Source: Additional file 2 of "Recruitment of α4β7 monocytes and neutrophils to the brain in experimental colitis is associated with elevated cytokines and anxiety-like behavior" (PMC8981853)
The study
The authors give mice dextran sodium sulfate (DSS) in drinking water to cause colitis, a model of inflammatory bowel disease. They ask whether circulating immune cells interact with the walls of brain blood vessels, which molecules are involved, and whether this relates to brain cytokines and behaviour.

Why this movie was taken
It compares an untreated control with a colitic animal. Live intravital spinning disk confocal imaging (20X water objective) of pial vessels of the meninges over the parietal cortex, through thinned skull in anaesthetised C57BL/6J mice (female, according to the text citing this file), on day 7 (5 days DSS, then water; controls water only). Injected rhodamine-6G labels all leukocytes. Greyscale; top panel Control, bottom panel Colitis. The related figure also labels endothelium with CD31; whether it is shown here is not stated. Rolling cells are defined as moving slower than erythrocytes, adherent cells as stationary for at least 30 s. Stated frame rate 7 frames per second (whether capture or playback is not said); no clock. Scale bar 25 µm.

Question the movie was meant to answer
How do leukocytes behave along brain vessel walls in control and colitic mice, and does this differ?

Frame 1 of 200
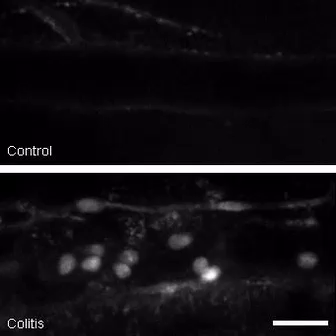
Pial vessels carry blood across the brain surface, and their endothelium, sealed by tight junctions, normally gives leukocytes little to hold. In other inflamed venules, cytokines make the endothelium display selectins, which catch passing leukocytes in brief bonds so that they roll. Chemokines then activate leukocyte integrins, which bind endothelial ligands such as ICAM-1 or VCAM-1 and arrest the cell. The experiment asks whether inflammation in the gut brings this cascade to brain vessels.

The control vessel, about 25 µm wide, holds no distinct leukocyte in its lumen; only its walls show, with faint punctate signal. The colitic vessel, about 35 µm wide, already holds roughly nine rounded, rhodamine-6G-loaded leukocytes, each about 7–10 µm across, several in pairs and one bright pair against the lower wall. Their crisp outlines suggest slow or arrested cells, since cells at blood speed would probably smear, but one frame cannot separate rolling from adhesion. Cells that seem mid-lumen may be resting on the vessel wall above or below the focal plane.

The elongated bodies along the upper wall are probably endothelial or perivascular cells, and the granular patches may be mitochondria-rich cells, as rhodamine-6G accumulates in mitochondria. Neither should be counted as recruited leukocytes yet.

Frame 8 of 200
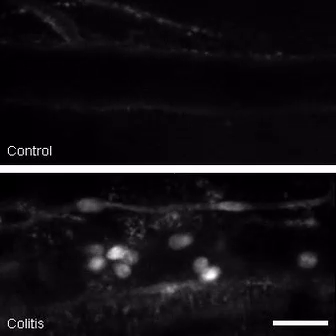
One leukocyte in the colitic vessel is rolling, while the other eight in the lumen hold their places, so interacting cells here already split into moving and stationary groups. The mover starts as the hindmost cell, creeps about 6–7 µm until it abuts its neighbour and lingers there. It then jumps roughly 16 µm within two frames to the next pair, briefly smearing as it goes.

Such stop-and-go travel fits bonds, probably selectin–ligand, forming at the cell's front and breaking at its rear under flow; the jump suggests several let go together. The neighbour may have held it up physically, or the cells may have bound each other, as PSGL-1 and L-selectin allow elsewhere, but they could also merely overlap in depth.

The stationary cells are probably integrin-held, though this interval is too short for the 30-second adhesion criterion. The control vessel still shows no distinct slowed leukocyte.

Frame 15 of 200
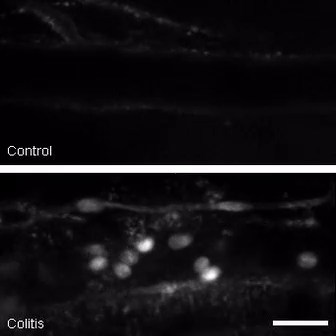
The rolling leukocyte breaks free of its second pause and passes the group that seemed to hold it. It barely shifts at first, then advances about 10 µm within three frames, its outline merging with a dimmer neighbour before separating downstream. It then slows to a creep of about 2 µm over the last two frames. This again fits clusters of bonds, probably selectin–ligand, letting go under flow and new ones catching the cell. Any cell–cell grip was brief, and the neighbour was not dragged along. The mover either climbed over it or slid past at another depth.

The same eight leukocytes keep their places, which suggests stronger, probably integrin-mediated anchorage, though they have not been followed for 30 s. If 7 frames per second is the capture rate, the mover averaged roughly 13 µm/s, a plausible rolling speed in other venules.

The control endothelium still holds no distinct leukocyte.

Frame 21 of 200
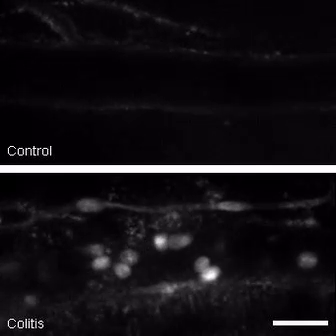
A second leukocyte is now rolling into the colitic segment from upstream along the lower wall. It sharpens from a faint, out-of-focus haze over the last few frames and advances about 1.5–2 µm per frame, so the endothelium is still catching cells.

The first roller has changed from jumps to a steadier glide of roughly 7 µm, ending against the elongated leukocyte ahead. This averages about 8 µm/s if 7 frames per second is the capture rate. Bonds, probably selectin–ligand, may be forming and breaking more evenly here, perhaps because the endothelium presents more ligand or early integrin bonds add drag.

My earlier count of eight stationary cells needs correcting: the brighter cell of the upstream pair creeps about 1.3 µm downstream while its dim partner stays put. It may be rolling very slowly, or crawling on integrins. The other cells hold position, still short of the 30-second criterion. The control lumen again shows no distinct leukocyte.

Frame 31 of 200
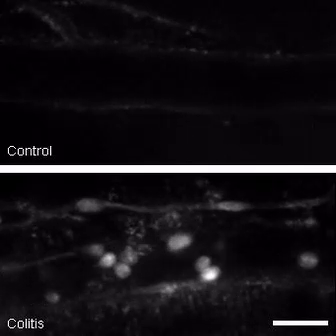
The inflamed vessel wall is now holding leukocytes at several grades of grip, with three moving at different slow speeds among the stationary ones. The first roller advances about 7–8 µm and is not stopped by the elongated leukocyte ahead: their outlines merge, so it is probably rolling over or past that cell at another depth. The second roller continues along the lower wall by about 10 µm, roughly 7 µm/s if 7 frames per second is the capture rate.

The brighter cell of the upstream pair moves about 3.5 µm, leaving its dim partner and reaching the next pair. At roughly 2.5 µm/s on the same assumption, it is much faster than typical intravascular crawling, so slow rolling now seems likelier. In other venules, partly activated integrins can slow selectin-mediated rolling this way.

A thin streak appears upstream in the last frame, probably an unattached cell or platelet smeared by fast flow. The other leukocytes essentially stay put; the control lumen remains without visible leukocytes.

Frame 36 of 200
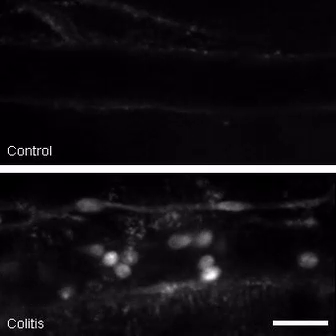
The first roller clears the elongated leukocyte it had overlapped, so neither an arrested neighbour nor any bond between them holds it for long. It hops roughly 6 µm within two frames, blurring as it separates, then slows to about 1–1.5 µm per frame. This is the same release-and-recapture rhythm as before, probably selectin–ligand bonds failing in a cluster and then re-forming. The elongated cell stays put and regains its dimmer outline, which supports the idea that the two overlapped in depth. Its anchorage is evidently stronger, probably through integrins.

The second roller travels steadily along the lower wall, about 6–7 µm in all, so its bonds seem to form and break more evenly. The slow bright leukocyte gains only about 1.5 µm as it presses against the next pair without displacing them, so contact may now be hindering it.

The dimmer cell of the pair at the lower wall begins to slip, moving about 1.4 µm along its fixed bright partner, so its anchorage is probably loosening.

Faint streaks pass near the cluster, probably unattached cells in fast flow, so the held cells are resisting moving blood. The control lumen still shows no distinct leukocyte.

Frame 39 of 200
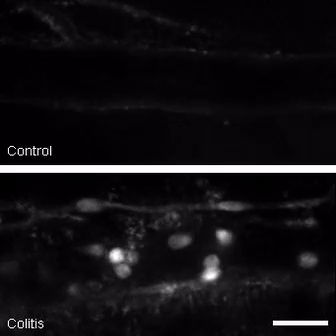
The dimmer cell of the pair at the lower wall keeps slipping on the colitic endothelium, and faster. It shifts about 2–2.5 µm downstream in small, steady steps while its bright partner stays fixed. Its anchorage has probably loosened, or it was only weakly held, so position in a cluster does not predict grip.

The first roller hops again, covering about 9 µm: it accelerates, spreads out as it moves fastest, then slows and becomes compact. This again fits bond failure and recapture.

The slow bright leukocyte advances nearly 3 µm in three frames, faster than before, and edges over its dim neighbour. My suggestion that contact was hindering it is therefore weakened; any obstruction was brief. The second roller continues about 4 µm but fades, probably as it follows the curved wall out of focus rather than detaching.

The remaining leukocytes hold position, and the control lumen still shows none.

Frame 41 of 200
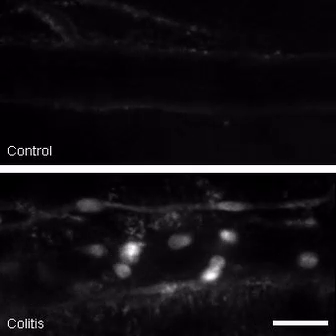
The slow bright leukocyte abruptly loses part of its grip, behaving much like the first roller did earlier. It creeps about 1.5 µm, then jumps 5–6 µm in a single frame, swinging sideways over its dim neighbour as its outline softens. Several load-bearing bonds, probably selectin–ligand with some integrin contribution, may have let go together once it had worked its way past the obstruction. I described this cell as a slow roller, but the jump shows that its slowness was not a fixed state. The neighbours it touches stay anchored.

The dimmer cell at the lower wall shifts another 2–2.5 µm, mostly in the last frame, swinging around its fixed bright partner while keeping contact. Flow could be pivoting it on a cell–cell bond, or it may simply be rolling past.

The first roller slows to about 1 µm per frame, consistent with recapture. The second fades into haze, so its fate is unclear. The control lumen still shows no distinct leukocyte.

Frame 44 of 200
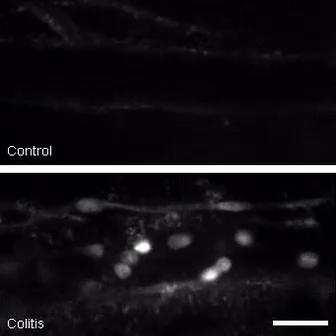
In the control vessel, blood carries a labelled cell past the endothelium without visible capture. Faint streaks appear near the upper wall, continue downstream in the next frame and are gone in the last. The cell, a leukocyte or possibly a platelet, was moving far faster than any colitic roller. So the empty control lumen does not simply mean absent flow or label; this endothelium seems to offer little grip.

In the colitic vessel, the slow bright leukocyte is recaptured. It moves about 3 µm in the first frame, then slows to roughly 1 µm per frame and becomes compact, as new bonds presumably take the load. The first roller does the reverse, accelerating from under 1 to about 4 µm per frame as its bonds fail.

The second roller, dim but still traceable, brakes sharply from about 2 to below 0.5 µm per frame where it meets a faint body already lying on the lower wall. Added bonds, or obstruction by that body, could be stopping it.

The dimmer cell at the lower wall swings about 3 µm around its fixed partner, slowing while still touching it. This favours a cell–cell tether over independent rolling, without proving it. The other leukocytes hold position.

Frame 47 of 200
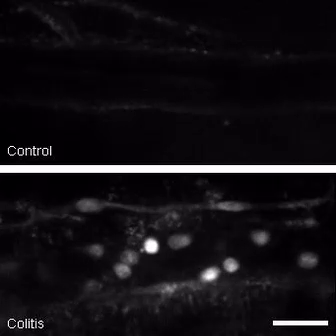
The dimmer cell at the lower wall breaks away from its anchored bright partner. It starts at about 0.7 µm per frame, speeds up to about 1.4 µm as a gap opens, and continues downstream without swinging. Contact was probably restraining it. It does not sweep off at blood speed, so endothelial bonds, probably selectin–ligand, must still hold it.

The slow bright leukocyte brakes from about 2 to 0.6 µm per frame. Its rear draws out into a point, then a small bead that lags behind the rounded body. This looks like a membrane tether, which rolling neutrophils elsewhere pull from their rear and which bears load on P-selectin [PMC4928115], although a platelet or shed fragment could look similar.

The first roller stays stretched over two steps of about 3 µm, then rounds up and halves its speed, consistent with recapture. The second roller, faint over the body on the lower wall, creeps only about 0.4 µm per frame, so it is nearing arrest. The other leukocytes hold position. Faint streaks in the control lumen suggest another cell passing uncaught.

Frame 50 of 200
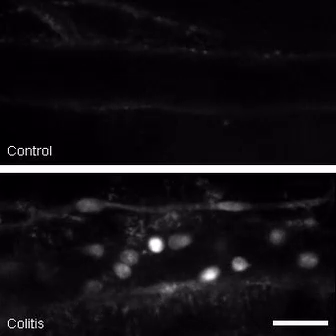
Three leukocytes in the colitic vessel keep rolling clearly under the same flow at different speeds, while the second roller barely creeps, so grip probably differs from cell to cell. The cell that left its bright partner advances about 4 µm at a steady 1.1–1.6 µm per frame, remaining slow and therefore still held by endothelial bonds. A small point emerges from its downstream edge. Rolling neutrophils elsewhere can throw a detached tether forward as a "sling" [PMC4928115]; a protrusion or bound platelet is also possible.

The slow bright leukocyte brakes gently, gaining about 2 µm and nearing the elongated cell ahead. Its trailing bead moves only about 1 µm, so the gap widens. A tether fixed at its tip should not advance, so my tether reading now needs slipping bonds; a separately rolling platelet or fragment is as likely.

The first roller covers about 7 µm, speeding up and then slowing while dimming, probably as it leaves focus. The second roller gains about 1.5 µm in all, dim on the lower wall. The other distinct leukocytes hold position, and the control endothelium holds none.

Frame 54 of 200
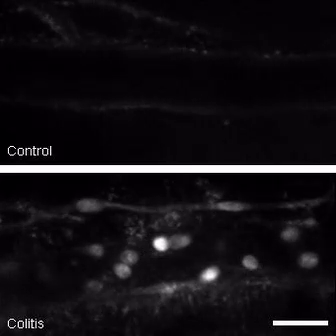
The colitic endothelium keeps three leukocytes in slow, braked motion while their anchored neighbours resist the same flow. The first roller slows from about 1.8 to 1 µm per frame, again consistent with recapture, and stays dim but visible, so it has not simply detached. The slow bright leukocyte gains only about 2 µm and comes up against the elongated cell, which does not budge. Its last step is small, so contact may be slowing it, though similarly small steps occurred before they touched. Its trailing bead seems to catch up, smearing forward beside the cell as it fades. A tether fixed to the wall should have lagged further, so a platelet or fragment, or a tether that broke, now seems likelier.

The cell that left its bright partner rolls about 4–5 µm at a steady 1.2 µm per frame. Its leading point travels with it, shifts toward the lower side and then vanishes. A sling stuck to the wall should have stayed behind, so a surface projection or bound platelet, carried under as the cell rotates or lost from it, now seems likelier.

The second roller creeps about 0.3 µm per frame, close to stopping. The control endothelium still holds no distinct leukocyte.

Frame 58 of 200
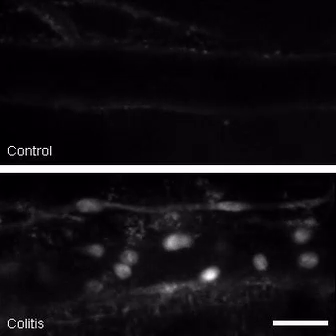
The slow bright leukocyte is not blocked for long: it breaks its near-standstill against the elongated cell and moves onto or past it. It gains only about 0.4 µm in the first frame, then roughly 4 µm in the next three, braking again in the last. Its signal drops as the outlines merge, which suggests it is being lifted out of focus over its neighbour. The elongated cell does not budge, so its anchorage, probably integrin-mediated, also withstands contact. Any brake from contact was therefore brief. A thin, faint process appears downstream of the pair and stays put, possibly a protrusion or tether from either cell, or a platelet.

The first roller glides about 1.3 µm per frame, without its earlier hops. The cell from the lower wall covers about 4.5 µm, and its oval outline reorients across the flow, as expected if it is turning over as it rolls. The second roller moves less than 1 µm and has all but stopped on the lower wall, probably as integrins take over.

The other distinct leukocytes hold position; the control endothelium still holds none.

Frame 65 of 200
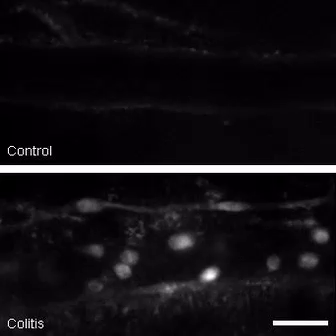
The colitic endothelium turns a roller into a stationary cell: the second roller now shifts only about 0.5 µm in seven frames, at the lower-wall site where it met the faint body. Integrin bonds probably hold it, although obstruction could help, and 30 s of stillness has not been shown.

The other three rollers stay braked. The first advances about 9 µm, mostly at 1.2–1.8 µm per frame and slower in the last step, so its glide continues with modest variation. It also brightens as it returns to focus, which supports focus loss rather than detachment as the reason for its earlier dimming.

The cell from the lower wall creeps about 0.5 µm per frame, speeds up to about 1.4 µm, then slows, gaining nearly 6 µm. Bonds, probably selectin–ligand, may be failing and re-forming; a brief rise in flow could also contribute.

The slow bright leukocyte spreads further over the elongated cell, their joint outline shortening as its rear advances about 2 µm. It is riding over that cell or passing at another depth, without dislodging it.

The other leukocytes stay anchored, and the control endothelium holds none.

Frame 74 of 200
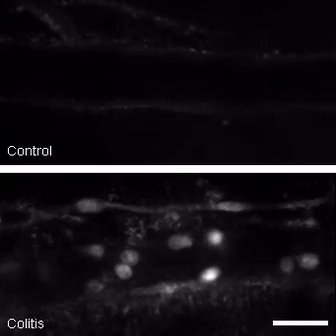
The slow bright leukocyte pulls free of the anchored elongated cell, the second cell to pass it without dislodging it. Their joint outline lengthens and splits into two cells. The mover then rolls on at roughly 1.5–2 µm per frame, rounding up and regaining its brightness, while the elongated cell returns to its dimmer outline. This supports passage at another depth or over the top, with bonds, probably selectin–ligand, still braking the mover beyond it.

The first roller advances at about 1.2 µm per frame and rolls out of view downstream, so it was never seen to arrest or detach. The cell from the lower wall creeps about 6 µm, dimming and nearly stopping in the last frame as it nears a stationary neighbour; contact or new bonds could explain this. The second roller stays arrested to within about 1 µm.

A brief streak near the lower wall shows flow continuing past the anchored cells. If 7 frames per second is the capture rate, the whole movie lasts under 29 s, so it cannot by itself satisfy the 30-second adhesion criterion. The control endothelium still holds none.

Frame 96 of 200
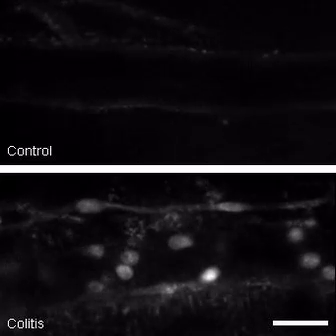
The two remaining rollers travel toward the downstream end of the colitic segment without arresting, while the cells they pass stay anchored. The cell from the lower wall creeps about 0.5 µm per frame against its stationary neighbour, slips around that cell's wall-facing side, then advances at roughly 1.6 µm per frame before slowing near the edge of view. The slow phase coincided with contact, so the neighbour, or a transient cell–cell bond, probably held it back. Endothelial bonds alone remain possible, since it crept similarly before reaching that neighbour.

The formerly slow bright leukocyte covers about 36 µm, mostly at 1.3–1.6 µm per frame with one faster stretch near 2.5. That averages about 12 µm/s if 7 frames per second is the capture rate, close to the first roller's early speed, so its slowness was a passing state of grip. It dims yet remains traceable, probably having rolled out of focus.

The second roller stays put on the lower wall throughout, the only roller seen so far to become arrested. The control endothelium still holds no distinct leukocyte.

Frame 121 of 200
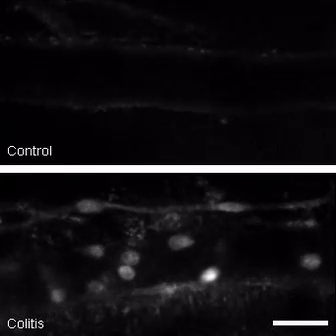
The colitic endothelium loses its two moving rollers downstream and catches a new cell. The cell from the lower wall has left view by frame 104. The formerly slow bright leukocyte rolls at 1–1.3 µm per frame, then slows to about 0.5 µm as it crosses the edge, so neither was seen to arrest or detach.

Near the upstream lower wall, a leukocyte emerges from haze and slows from roughly 1 to 0.3 µm per frame. Increasing bond number, probably selectin–ligand with some integrin help, could explain this braking; it has not arrested.

The anchored group remains, including the arrested second roller. Its elongated member develops a pointed downstream tip while its body stays put, perhaps a protrusion of an integrin-activated cell beginning to polarise, although a bound platelet could look similar. One cell of the touching pair shifts by less than 1 µm, so anchorage can allow slight pivoting.

The control endothelium still holds no distinct leukocyte.

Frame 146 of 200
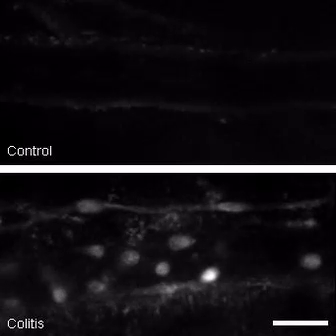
One long-stationary leukocyte of the touching pair loses its anchorage and rolls away, so stillness here was reversible. It creeps about 2 µm over the first 12 frames, then moves 6–7 µm in the next five, swinging around its fixed partner. It separates and continues at roughly 1 µm per frame, slow enough that endothelial bonds must still brake it. Its integrin bonds, if they were the anchor, may have weakened and left selectins carrying the load; the swing suggests that its partner briefly tethered it or simply blocked its path. The slight pivoting I described earlier was probably the start of this release.

The newcomer at the upstream lower wall does the opposite, slowing to only about 1 µm in total: near-arrest, possibly with integrin help. A faint body appears behind it, perhaps another arriving cell. The elongated cell's pointed tip persists, without settling whether it is a protrusion or a bound platelet.

In the control vessel, a brief streak near the upper wall suggests another cell passing uncaught.

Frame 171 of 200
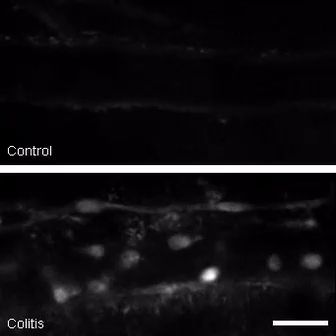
The leukocyte that lost its anchorage now rolls about 50 µm along the inflamed endothelium, averaging 2 µm per frame (roughly 14 µm/s if 7 frames per second is the capture rate). It covers about 10 µm in the first four frames, slows to roughly 0.8 µm per frame as it reaches the bright anchored leukocyte, slips around that cell's lumen-facing side, then speeds to about 3 µm per frame before slowing again. Release therefore returned it to rolling, probably on selectins, while the bright cell's grip, probably integrin-based, withstood the contact.

The faint follower upstream proves to be another roller: it overtakes the nearly arrested newcomer, then slows beside it on its downstream side.

The elongated cell's tip lengthens by about 3 µm into a thin process while its body stays put. A protrusion or flow-drawn membrane is now likelier than a platelet alone.

A long streak crosses the control lumen over two consecutive frames: flow there carries a labelled cell past uncaught, at least 100 µm per frame, some fifty times faster than these rollers.

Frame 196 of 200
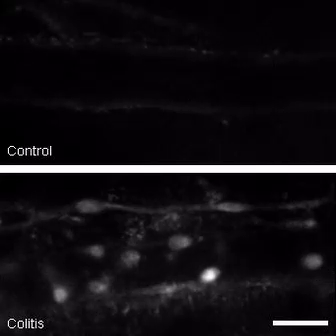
The leukocyte that lost its anchorage rolls out of view without re-arresting, so its release was lasting. It creeps at about 0.7 µm per frame, speeds to about 2.3, drops to about 0.3 against the last anchored cell, then slips around that cell's wall-facing side at roughly 3. Contact probably held it briefly, and the anchored cell again stays put.

The elongated cell's process stretches several micrometres further, becomes beaded and breaks up, leaving one bead where the tip had earlier been while the body stays anchored. This suggests a flow-drawn membrane strand that broke or retracted, weakening my reading of active polarisation; a chain of platelets remains possible.

The newcomer at the upstream lower wall now essentially holds still, probably with integrin help. Its follower does not stop: a dim body, most likely that cell, leaves it, slips past the arrested second roller and the remaining pair cell, jumps about 17 µm in one frame, then creeps at about 0.6 µm per frame through mid-lumen. It is probably out of focus on another part of the wall.

Seven leukocytes remain held on the colitic endothelium, not all for the whole movie; the control endothelium holds none, consistent with colitis increasing grip, though only one vessel of each is shown.

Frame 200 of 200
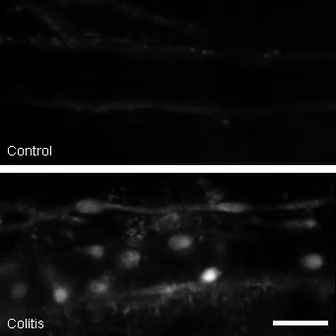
The colitic endothelium is still catching leukocytes as the movie ends. A dim, rounded cell enters at the upstream end near the lower wall and advances about 2 µm per frame, slowing slightly if at all. If 7 frames per second is the capture rate, that is roughly 14 µm/s, within the range of the earlier rollers, so bonds, probably selectin–ligand, are already braking it. Its dimness probably means it lies out of focus. The dim mid-lumen body, probably the newcomer's former follower, speeds up to nearly 2 µm per frame and reaches the elongated cell, so it is still rolling.

The newcomer stays put, and the same seven leukocytes remain held, probably by integrins, without meeting the 30-second criterion here. The bead near the elongated cell's former tip also stays in place, so it is probably stuck to the wall.

The control endothelium holds none, although earlier streaks showed labelled cells passing. In these two vessels, colitis therefore goes with greater capture and retention, but the movie does not identify the molecules or show any cell leaving the vessel for brain tissue.

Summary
Rolling and arrest depend on how well endothelium and leukocytes bind under flow. In the colitic vessel, nine leukocytes are already held or slowed at frame 1. Three of them roll out of view by about frame 121, in jumps and slow creeps that fit bonds, probably selectin–ligand, failing and re-forming. A fourth holds almost still until frames 121–146, then releases and leaves by about frame 193. The other five essentially keep their places for all 200 frames (about 28 s if 7 frames per second is the capture rate), probably through integrins.

New cells keep arriving. The second roller, which enters around frame 15, brakes sharply at frames 42–44 where it meets a faint body on the lower wall and has stopped by about frame 60; it is still there at frame 200. A later newcomer slows from frame 110 and stops by frame 196, giving seven held cells at the end. A dim roller that overtook it is still moving, and another cell enters. The control endothelium holds none, although fast streaks show labelled cells passing.

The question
Leukocytes roll, pause, release, arrest and stay stationary on the colitic endothelium, whereas none is visibly slowed or held in the control vessel. Frames 1, 50, 96 and 200 show this contrast. Frames 36–96 show rolling, frames 41–65 one arrest, frames 121–171 release, and streaks at frames 42–43, 47, 142–143 and 153–154 uncaptured passage in the control.

The movie answers the question partly. The difference between these two vessels is clear, but there is only one of each and their widths differ (about 25 and 35 µm). Flow was not measured; the longest control streak advances over 100 µm per frame, against 60–75 µm for clear colitic streaks, so slower flow could have helped capture. Vessel type is not shown either. In another study, pial venules of sham-operated mice carried about 8 rolling leukocytes per 100 µm per minute, while arterioles showed hardly any [PMC3610295], so an empty control could also be an arteriole. At 7 frames per second, the recording is too short for the 30-second adhesion criterion. It identifies no molecules and shows no entry into brain tissue.

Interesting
1. Rollers often slow against anchored leukocytes, then slip past without dislodging them (frames 74–96 and 171–192). Held cells may delay others by physical obstruction or through brief L-selectin–PSGL-1 bonds, which let flowing neutrophils roll on adherent ones in vitro [PMC5437312]. Confidence is moderate for the slowing, low for the mechanism. Blocking L-selectin and comparing pause times at contact would test this.

2. The elongated cell's downstream tip lengthens, beads and breaks up between frames 121 and 196, leaving a fixed bead still present at frame 200. Flow may have drawn out and broken a membrane strand, which could deposit leukocyte material on endothelium. Confidence is low to moderate, because platelets could look similar. Separate membrane and platelet labels would tell them apart.

3. The most downstream held cell shifts about 3 µm with the flow between frames 1 and 200, while the bright anchored cell and a nearby wall feature stay within about 0.3 µm. At 7 frames per second this is about 6 µm per minute, near the roughly 10 µm per minute of neutrophils crawling in inflamed muscle venules [PMC4007766]. It may be crawling on integrins, or its bonds may be slipping. Confidence is moderate for the shift, low for the cause. Longer imaging with LFA-1 or Mac-1 blockade would test this.

